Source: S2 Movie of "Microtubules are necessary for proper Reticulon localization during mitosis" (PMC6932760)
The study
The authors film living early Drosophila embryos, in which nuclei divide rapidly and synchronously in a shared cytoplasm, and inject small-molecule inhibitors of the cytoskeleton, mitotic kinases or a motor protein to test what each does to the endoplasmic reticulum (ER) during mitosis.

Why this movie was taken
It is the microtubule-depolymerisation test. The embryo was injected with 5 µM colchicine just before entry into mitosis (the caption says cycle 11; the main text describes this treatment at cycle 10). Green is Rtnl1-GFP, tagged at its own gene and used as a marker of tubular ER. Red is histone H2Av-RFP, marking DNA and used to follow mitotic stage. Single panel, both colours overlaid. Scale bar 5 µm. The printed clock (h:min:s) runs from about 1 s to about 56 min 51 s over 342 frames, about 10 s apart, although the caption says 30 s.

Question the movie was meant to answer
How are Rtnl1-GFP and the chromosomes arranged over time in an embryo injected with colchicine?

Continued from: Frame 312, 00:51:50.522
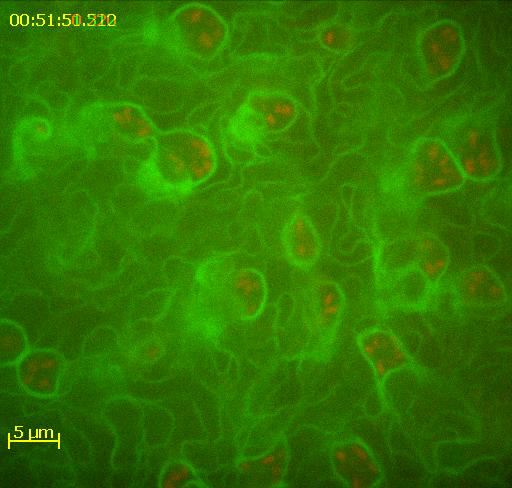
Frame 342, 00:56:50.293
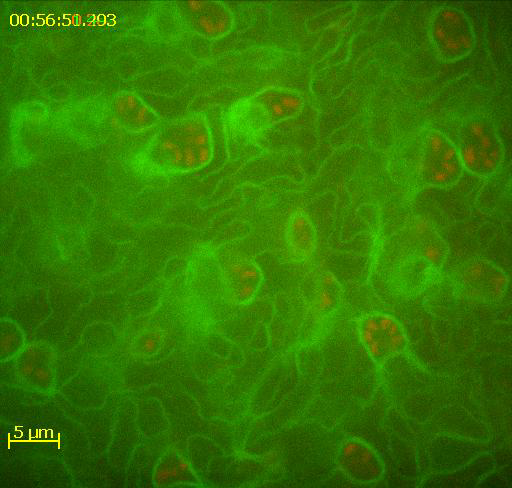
The embryo is still held in mitosis at almost 57 minutes, with condensed, unaligned and unseparated H2Av clumps, while its ER keeps reshaping locally. The haloed and comma-shaped nuclei appeared to open into each other at their shared corner: from about 52:30 to 55:30 their rims ran on as one hourglass outline with no Rtnl1 boundary across the neck, whose signal fell almost to the level inside the nuclei. By about 56:00 a boundary crossed the neck again. This is probably a brief fusion, or a gap in the shared membrane, that resealed; a boundary tilted out of focus could look the same, and no chromosome was seen to cross. The haloed nucleus also went from rounded to flat-sided by about 54:20, and its basal cap was later drawn toward one corner, probably by renewed tension.

Membrane beside the next nucleus opened into a ring by 53:30 and had partly refilled by the end. The side-chamber nucleus's cavity likewise filled with hazy Rtnl1. A four-sided nucleus rounded up with its chromosomes around the periphery, leaving several Rtnl1 strands splayed from its base.

Across the movie, ER gathers, folds and drains around persistent envelopes but builds no consistent matched polar caps. This fits microtubules directing where ER gathers, rather than being needed for all remodelling; residual microtubules and actin remain untested here.

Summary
In a syncytial fly embryo, nuclei share one cytoplasm and each envelope is continuous with the ER. Microtubules normally build the spindle and help position this membrane. With colchicine, condensed H2Av-marked chromosomes began inside round Rtnl1-lined envelopes (0 min), which buckled within about 2 min. No metaphase plate or anaphase followed through 56:50, so the spindle checkpoint probably held mitosis, though no mitotic-state marker confirms this.

The membrane stayed active. Envelopes folded, lobed and pinched from 3–11 min, and Rtnl1-rich masses gathered beside individual nuclei, opened into chambers and refilled. Chambers recurred at the haloed nucleus's base (22–31, 31–43 and 46–49 min). An apparent micronucleus (about 33–39 min) shrank from view by 47 min, perhaps reabsorbed. The haloed and comma-shaped nuclei, touching from about 27 min, appeared to open into each other at about 52:30–55:30 before a boundary returned. Neighbours were unsynchronised, so the forces were local, perhaps from tubule tension or actin. Several of my early readings (a centrosome pair, stable vesicles, sealed partition) weakened as structures reversed.

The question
Condensed chromosomes stay scattered as unaligned, unseparated clumps. Rtnl1-GFP keeps outlining most nuclei, fills the cytoplasm with tubules, and gathers in irregular, usually one-sided patches and folds, with no consistent pair of polar caps. Frames at 11:20, 21:50, 34:40 and 56:50 show this; 0:01 shows the smooth starting rims.

The movie answers the descriptive question clearly, but only partly shows that microtubules cause normal Rtnl1 positioning. For comparison, the paper's untreated movie shows matched caps flanking the chromosomes within about a minute of condensation and anaphase after about 2.5 min, and its ciliobrevin-injected embryo also forms caps and divides, so injection alone does not abolish them. There is still no vehicle-injected control, microtubule label or centrosome label. Without a spindle, poles cannot be identified. Rtnl1 rims also persist in normal mitosis, so they do not show whether the envelopes stayed sealed, and hazy rims could be openings or focal tilt. The results fit microtubules being needed to focus Rtnl1 at poles, but not for all ER remodelling.

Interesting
1. The ER mesh becomes simpler. A branched mesh gives way to long, winding, sparsely branched tubules: junctions per length of tubule fall by about a quarter, mostly between 10 and 17 min, and stay low through about 35 min. Blurring the first frame to match the softer focus lowers the count by less than a tenth, so focus alone does not explain it; later frames are too soft to count. Tubule fusion may be reduced in prolonged mitosis. I am fairly confident of the change, but not of its cause. Junction counts with a general ER marker, in controls and with atlastin reduced, would test it.

2. Nuclei lose their spacing, many look smaller and fewer stay in view. Diameters fall from about 5–6 µm to often 4–5 µm, with narrow axes of 3–4 µm; some nuclei touch, and about 30 nuclear profiles become about 20. Lost astral spacing, reduced import, membrane transfer to the ER, or nuclei sinking from the cortex could explain this. Confidence is moderate because focus also changes; z-stacks and an import reporter would help.

3. Chambers recur beside the same Rtnl1-rich patch in the haloed nucleus. An anchored centrosome, actin force or local membrane supply could be responsible. Recurrence is clear in one nucleus, but the mechanism is a guess. Centrosome and actin labels, latrunculin, and photobleaching of a patch would separate these.

